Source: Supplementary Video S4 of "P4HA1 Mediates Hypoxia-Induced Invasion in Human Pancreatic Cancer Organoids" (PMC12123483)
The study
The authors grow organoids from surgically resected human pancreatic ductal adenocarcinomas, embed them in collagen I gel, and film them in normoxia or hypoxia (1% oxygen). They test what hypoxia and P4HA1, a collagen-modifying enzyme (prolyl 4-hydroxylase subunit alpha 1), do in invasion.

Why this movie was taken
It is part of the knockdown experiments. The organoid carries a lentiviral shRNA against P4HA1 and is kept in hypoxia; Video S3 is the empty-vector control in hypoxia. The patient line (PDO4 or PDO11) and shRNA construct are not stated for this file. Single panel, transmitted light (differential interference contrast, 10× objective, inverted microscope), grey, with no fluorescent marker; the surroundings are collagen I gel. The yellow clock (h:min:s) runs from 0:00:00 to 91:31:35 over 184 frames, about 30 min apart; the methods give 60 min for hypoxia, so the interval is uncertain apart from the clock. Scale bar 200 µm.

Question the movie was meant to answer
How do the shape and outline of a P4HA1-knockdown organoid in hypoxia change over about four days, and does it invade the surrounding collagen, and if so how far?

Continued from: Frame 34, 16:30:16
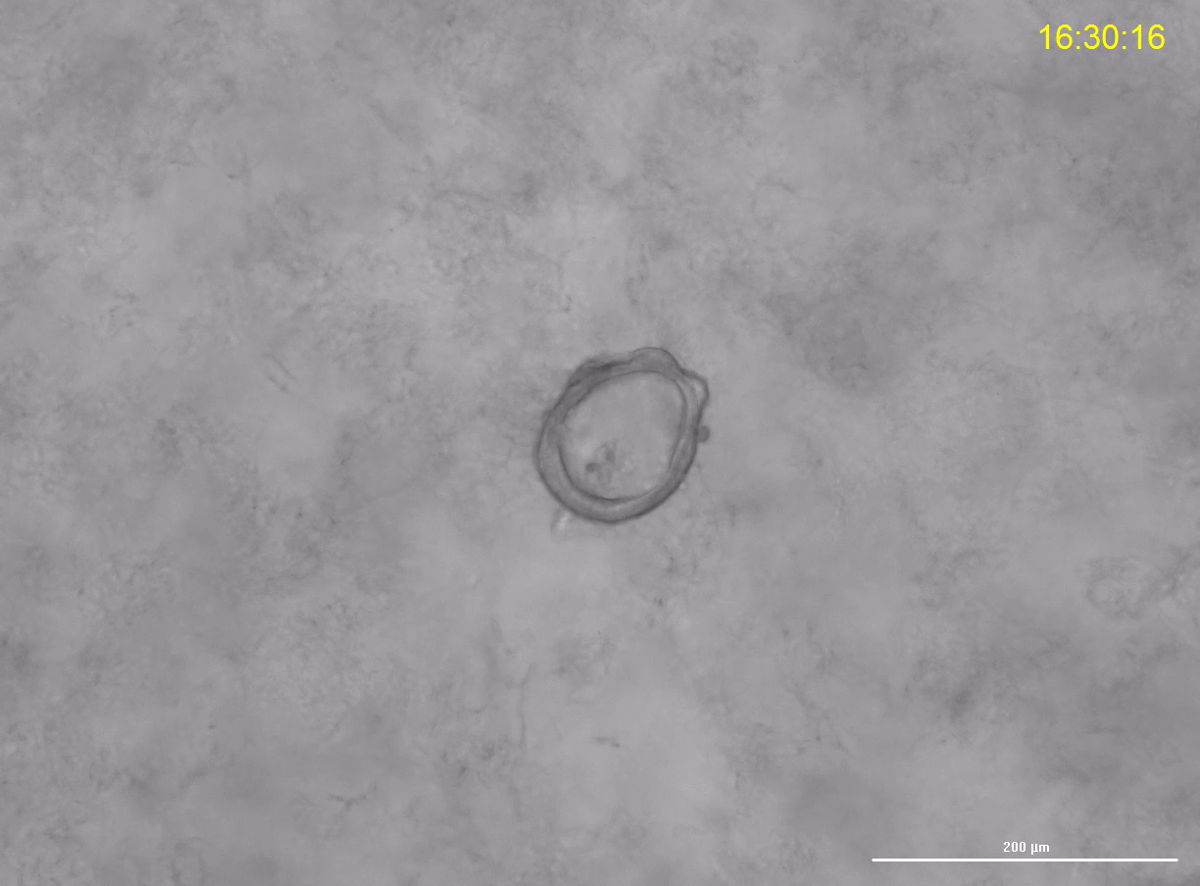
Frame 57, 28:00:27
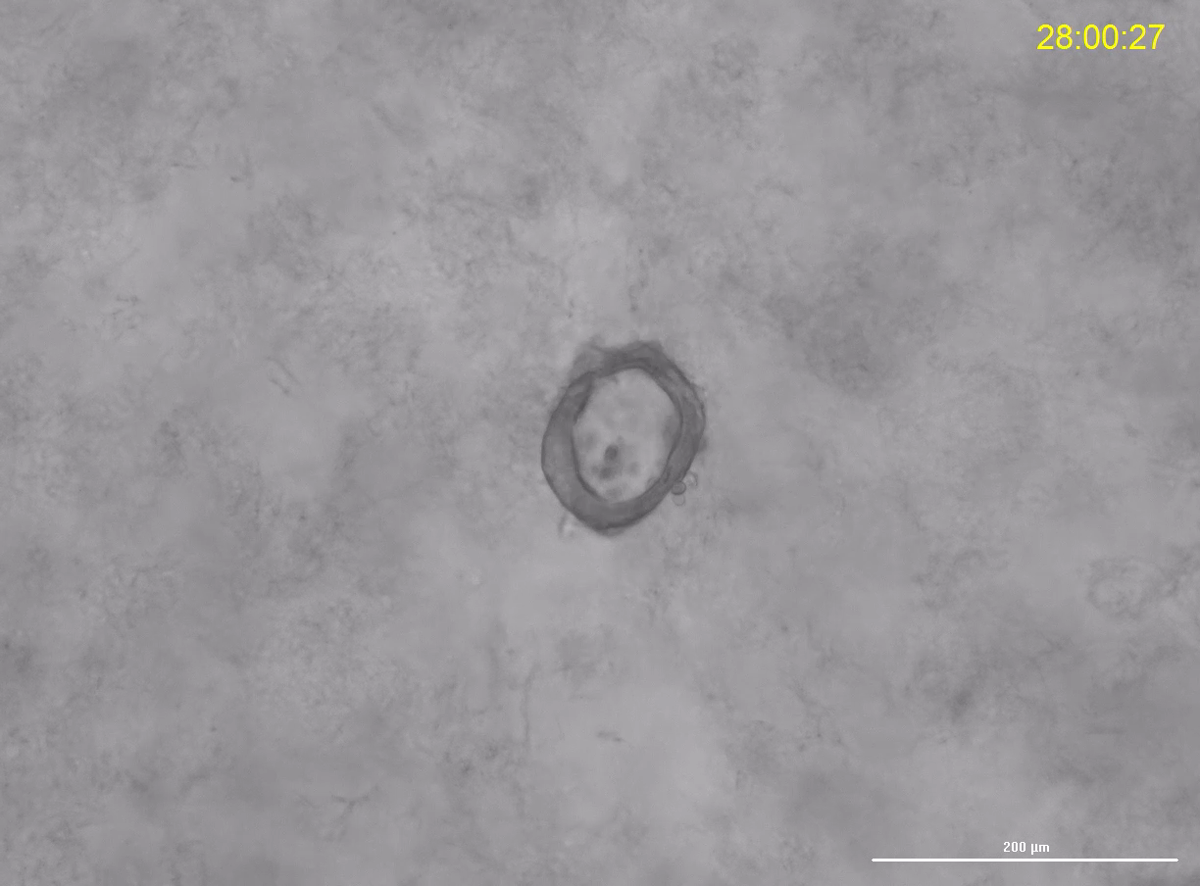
The cyst goes through a second cycle of filling, abrupt collapse and refilling, while its attempts to enter the collagen stay short-lived. Its lumen widens from about 83 to 90 µm by 22:00:22 and stays open until 23:30:24, then shrinks within an hour to about 60 µm across at 24:30. It then reopens slowly, to about 71 by 88 µm. This again suggests leakage or contraction followed by resealing and secretion, though no breach is visible. The surrounding collagen moves about 1 µm toward the cyst during that one hour, so the shrinking wall again pulls the gel with it. The wall thickens from roughly 15 to 20 µm as stretched cells relax and grow taller, and its retreat leaves a small gap to the flank body. Because the whole cyst is no smaller than at 16:30:16, added cell mass may contribute, but no division is resolved.

The angular bulge near the flank body is gone by 18:30:19. At the upper pole, a faint fan-shaped protrusion, probably a thin actin-driven sheet, reaches roughly 25 µm at 20:30:21 and then withdraws to a low stub. More dark bodies in the lumen and small rounded bodies on the lower flank suggest cell shedding or blebbing. No collective strand forms.

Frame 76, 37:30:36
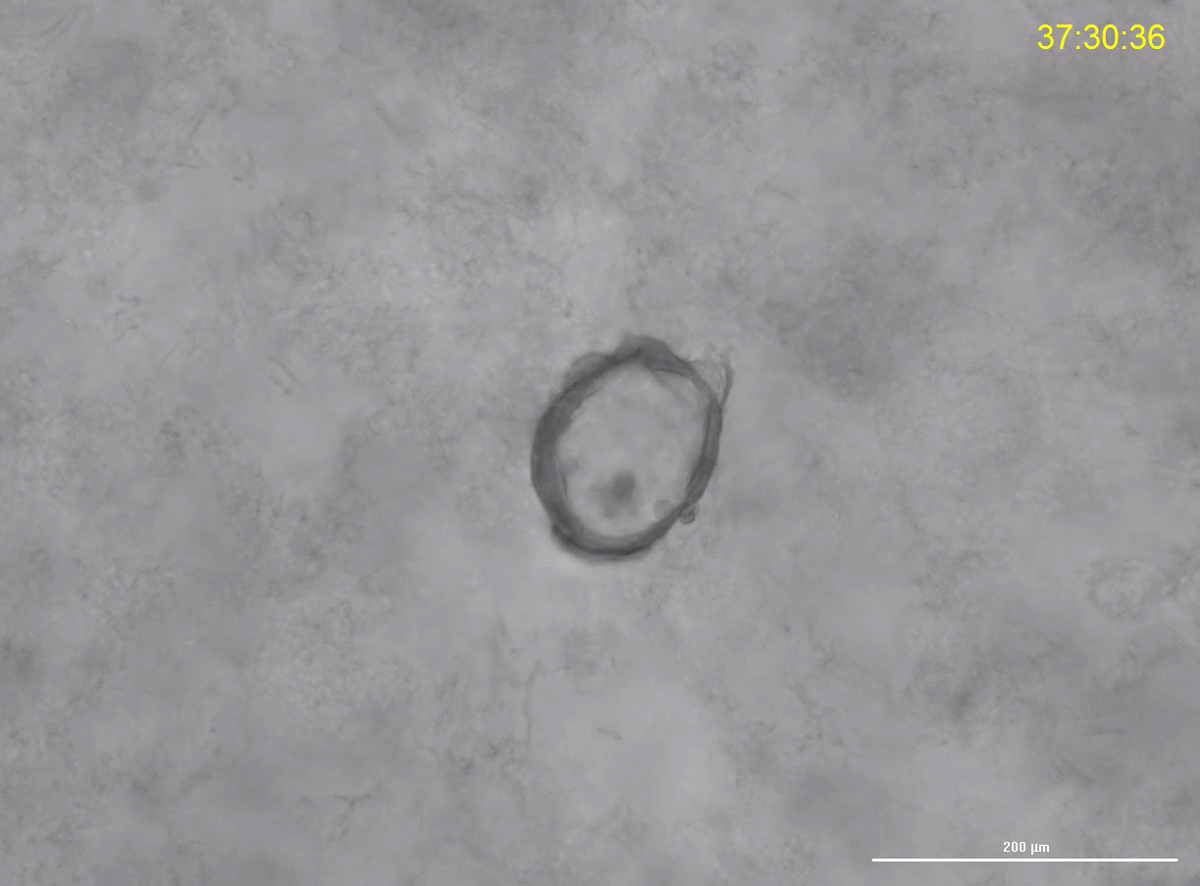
The cyst refills for a third time, interrupted by a partial loss, and now stretches past its earlier sizes. Its lumen widens from about 71 by 88 to 95 by 113 µm, roughly doubling in volume if depth scales likewise, while the wall thins from about 20 to 12–15 µm. Most of the gain comes by 34:00. Between 34:00 and 35:00 the lumen loses about a quarter of its area, perhaps a third of its volume, and then regains it by 37:30:36. This smaller setback resembles a brief leak or contraction that reseals before the cyst empties. Added cells may help the overall gain, but no division is resolved.

The basal probing also continues. A faint sheet at the upper pole shortens into a low, clear dome, and the wall beside it holds a small peak. The flank nearer the former flank body throws up brief corners at about 29:00 and 32:00. From 34:30:33 that wall extends a thin, clear protrusion, which by 37:30:36 reaches about 20 µm outward with a frayed tip, probably actin-driven extension pulling on collagen. It appears as the lumen narrows but keeps growing through the refill, so its advance does not depend on collapse.

Its base remains joined to the epithelium and no cell has detached; whether it lasts is open, since earlier ones withdrew.

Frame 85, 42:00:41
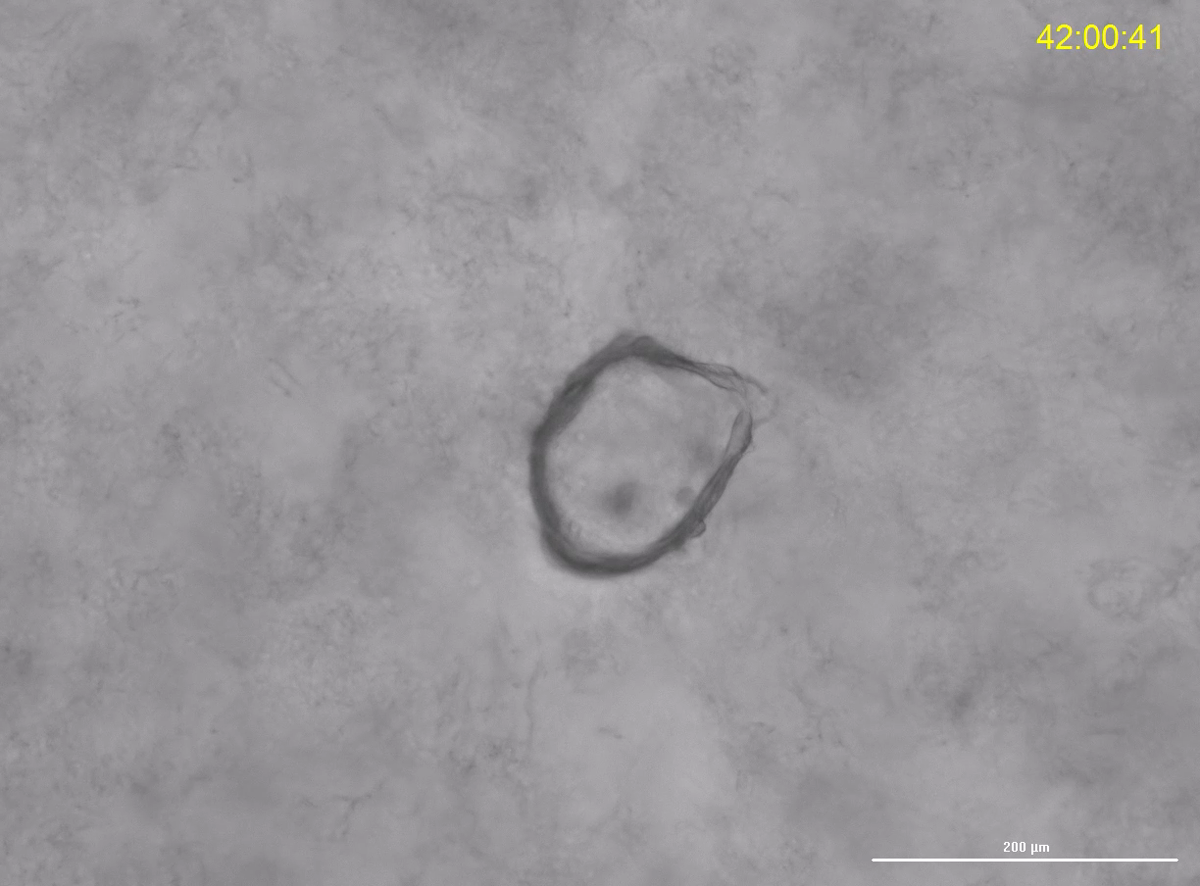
The epithelium is being drawn out into a corner around a persistent protrusion while the cyst keeps filling. The thin, clear outgrowth flares into a fan about 30 µm long by 39:00:38, shortens to a rounded bud at 40:00:40, then fans out again by 41:00:41. By 42:00:41 the neighbouring wall has followed it outward, and the lumen points into its base. It has now worked from the same patch for over seven hours, probably through repeated actin-driven extension and integrin grip on collagen, with traction and luminal pressure together pulling the wall along.

The lumen grows from about 95 by 113 to 124 by 129 µm, mostly toward this corner. There the wall becomes faint and seems interrupted, through extreme stretching or cells lying out of focus. Because the cyst has not collapsed, any seal there is probably still holding, though the site looks weak.

Only short, frayed extensions lie beyond the corner, and no cell has detached, so this is local outgrowth rather than a strand.

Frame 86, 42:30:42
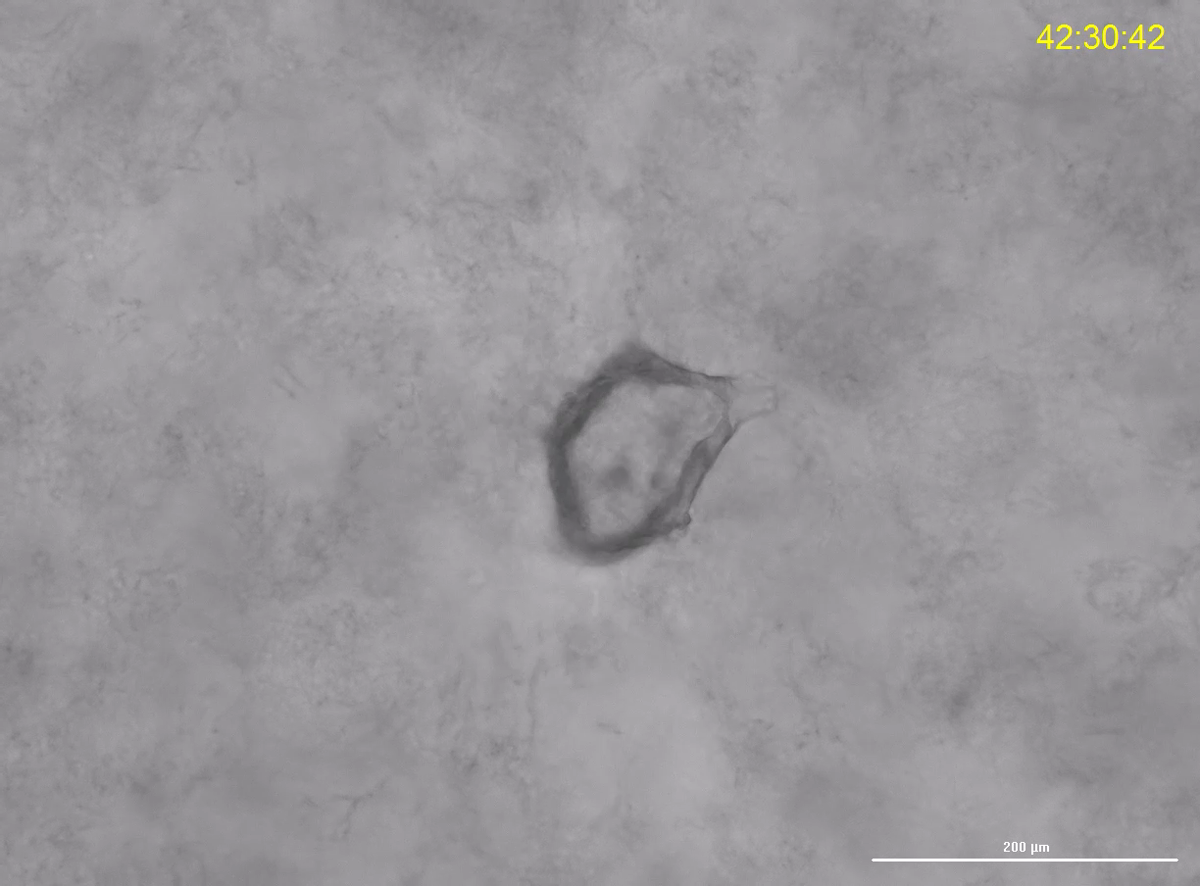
The cyst collapses abruptly for a third time and pulls the collagen in with it, while its outgrowth keeps hold. The lumen shrinks in half an hour from about 124 by 129 µm to roughly 85 by 105 µm, losing perhaps half its volume or more if depth follows. It turns angular, and the opposite wall thickens from about 10 to 15 µm as stretched cells recoil. Fluid probably escaped through the thinned corner, helped by actomyosin contraction, though no breach is visible and the luminal debris stays inside.

In the same half hour, collagen features across the whole field, even hundreds of micrometres away, move about 2 µm toward the cyst. The epithelium is therefore mechanically coupled to the gel around it, as integrin adhesion would provide. The opposite wall retreats about 12 µm and the flank below the corner somewhat more, yet the protrusion's tip ends up slightly further out. Its cell or cells now form a clear, blunt extension about 30–35 µm long and 20 µm wide, and a faint boundary separates it from the lumen. Straight walls converge on its base as if under tension, suggesting firm anchorage. The cells remain attached to the cyst, with no strand.

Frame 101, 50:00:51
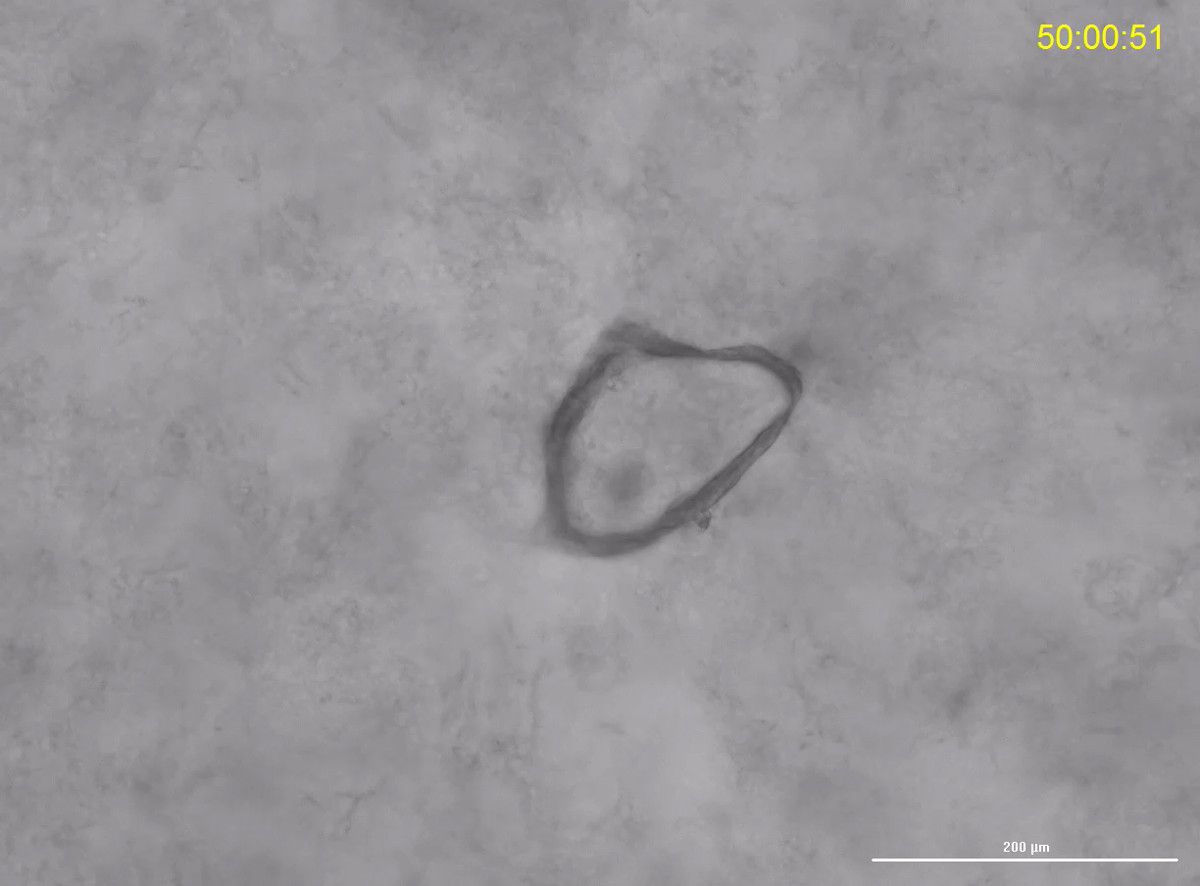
The cyst loses a little more fluid until about 43:30, then refills, and the cells of the outgrowth become part of an epithelial wall around a new extension of the lumen. The clear extension keeps its hold through 44:00:44, and its tip moves out only about 10–15 µm by 46:00:46, then nearly stops. The lumen front advances about 40 µm into its base, so the blunt projection shortens and darkens into a continuous wall about 10 µm thick by 50:00:51. Incoming fluid probably pushed the cavity outward while cells spread or rearranged along the gap; this thicker wall suggests the weak site was reinforced.

The opposite wall hardly moves, so growth is directional: the lumen lengthens from about 125 to 170 µm toward the corner, apart from a small, brief dip near 47:00. The swelling cyst does not push the surrounding collagen back; the gel instead creeps about 1 µm further inward, so net traction on it persists. In mouse pancreatic cancer organoids, contraction likewise strains and bundles collagen (PMC9445099). A peak persists at the upper pole, and the wall between it and the corner bends inward, perhaps under tension. A faint shadow beyond the corner could be gathered collagen or a protrusion out of focus. No strand or detached cell is visible, so the cyst has expanded collectively rather than dispersed.

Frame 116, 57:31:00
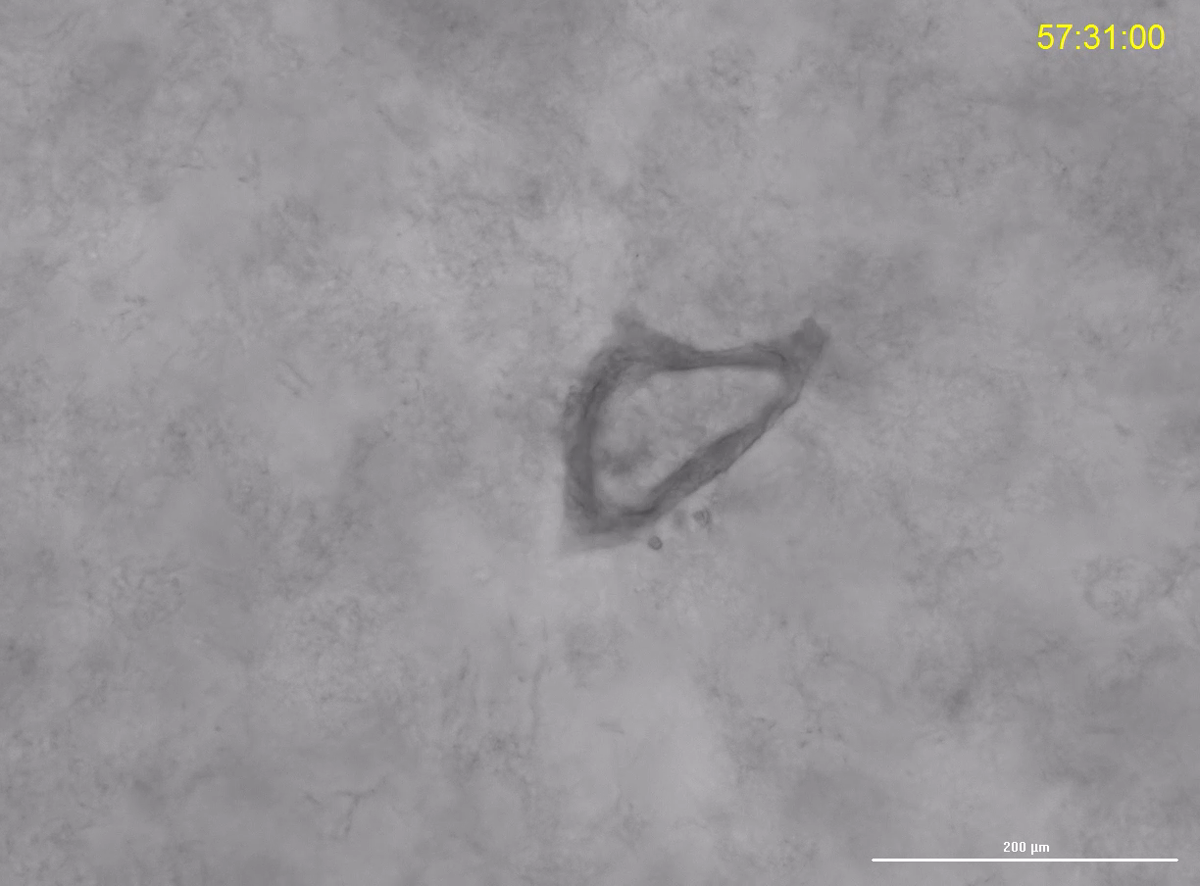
The cyst first swells a little more, then shrinks again in steps, while its corners stay anchored in the collagen. The lumen peaks near 180 µm long at about 52:00, then shortens to about 135 µm and narrows more. Part of the loss is gradual, but much of it comes in two drops, between 55:00 and 55:30 and between 56:30 and 57:31. The wall thickens to roughly 15–20 µm as stretched cells recoil. Repeated partial leaks or fluid reabsorption, with actomyosin contraction, could explain this; no breach is visible.

At the far corner, cells extend a faint fan of about 20 µm by 52:30:54. It becomes a denser stub, then a tapered horn whose tip ends about 30 µm beyond the former outline. Its outward reach during shrinkage suggests active protrusion and integrin grip. The upper peak persists and the lower pole grows a faint pointed skirt; straight or inward-bowed walls between these corners suggest tension.

The retreating lower flank leaves small rounded bodies behind in the gel, so these were probably pushed along by the swelling wall rather than firmly attached to it. The corners remain attached, with no long strand.

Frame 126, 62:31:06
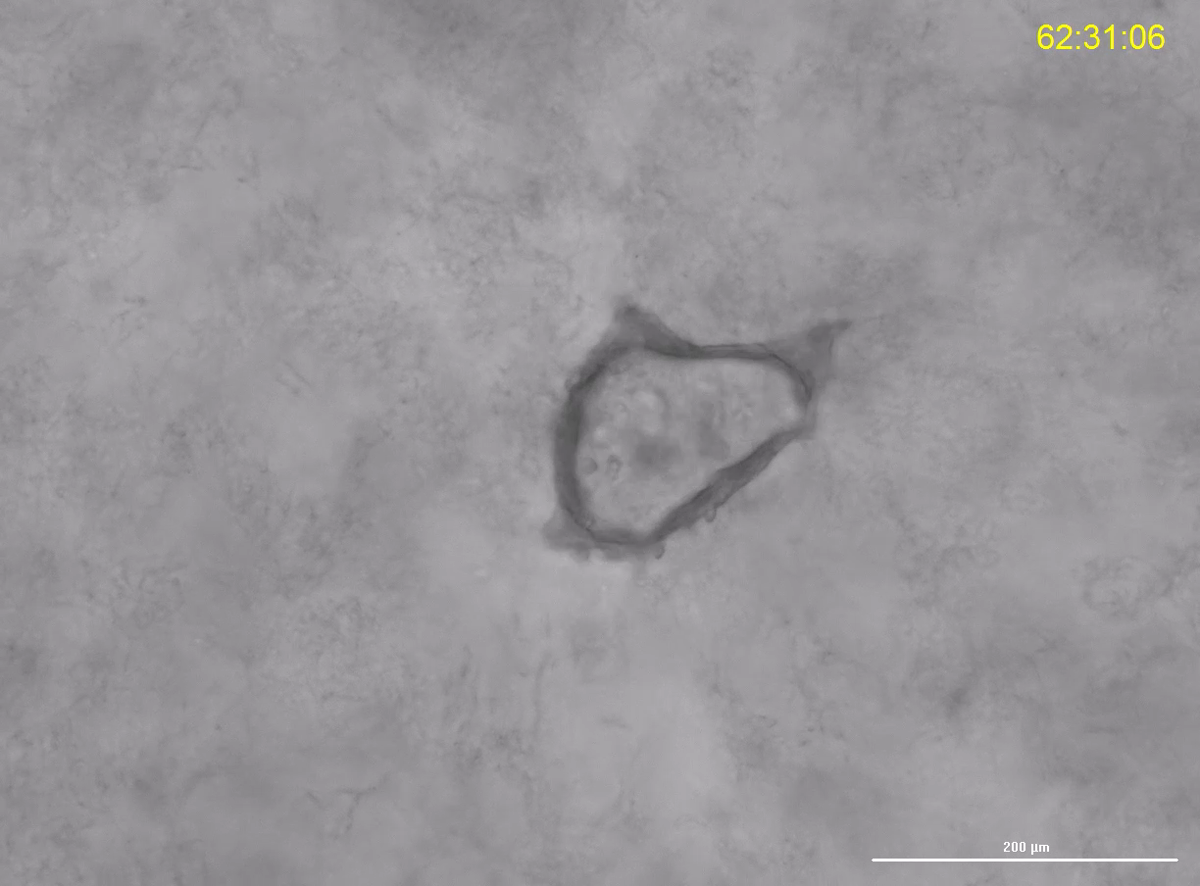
The cyst refills for a fifth time, and its anchored corners now stand out as separate basal protrusions rather than points of the lumen. The lumen widens from about 80 to 110 µm across and lengthens from about 140 to 160 µm, mostly after 60:01:02, while the wall thins to about 10–12 µm. Renewed secretion probably rounds the wall from within, while integrin grip keeps the outer tips in the collagen: the upper peak hardly moves and the lower skirt stays outside the rounded wall.

The far corner is the most active. Its horn spreads into a fan by 59:01:02, blunts, swings upward at 61:31:04, then tapers to a tip about 15–20 µm beyond its earlier reach. Such reorientation suggests cells testing the collagen through actin-driven extension. A small new wall corner appears beside its base.

The lower flank swells back against bodies that hardly moved, so these probably lie in the gel. Rounded luminal material may be shed cells or vacuoles. No cell detaches and no multicellular strand forms.

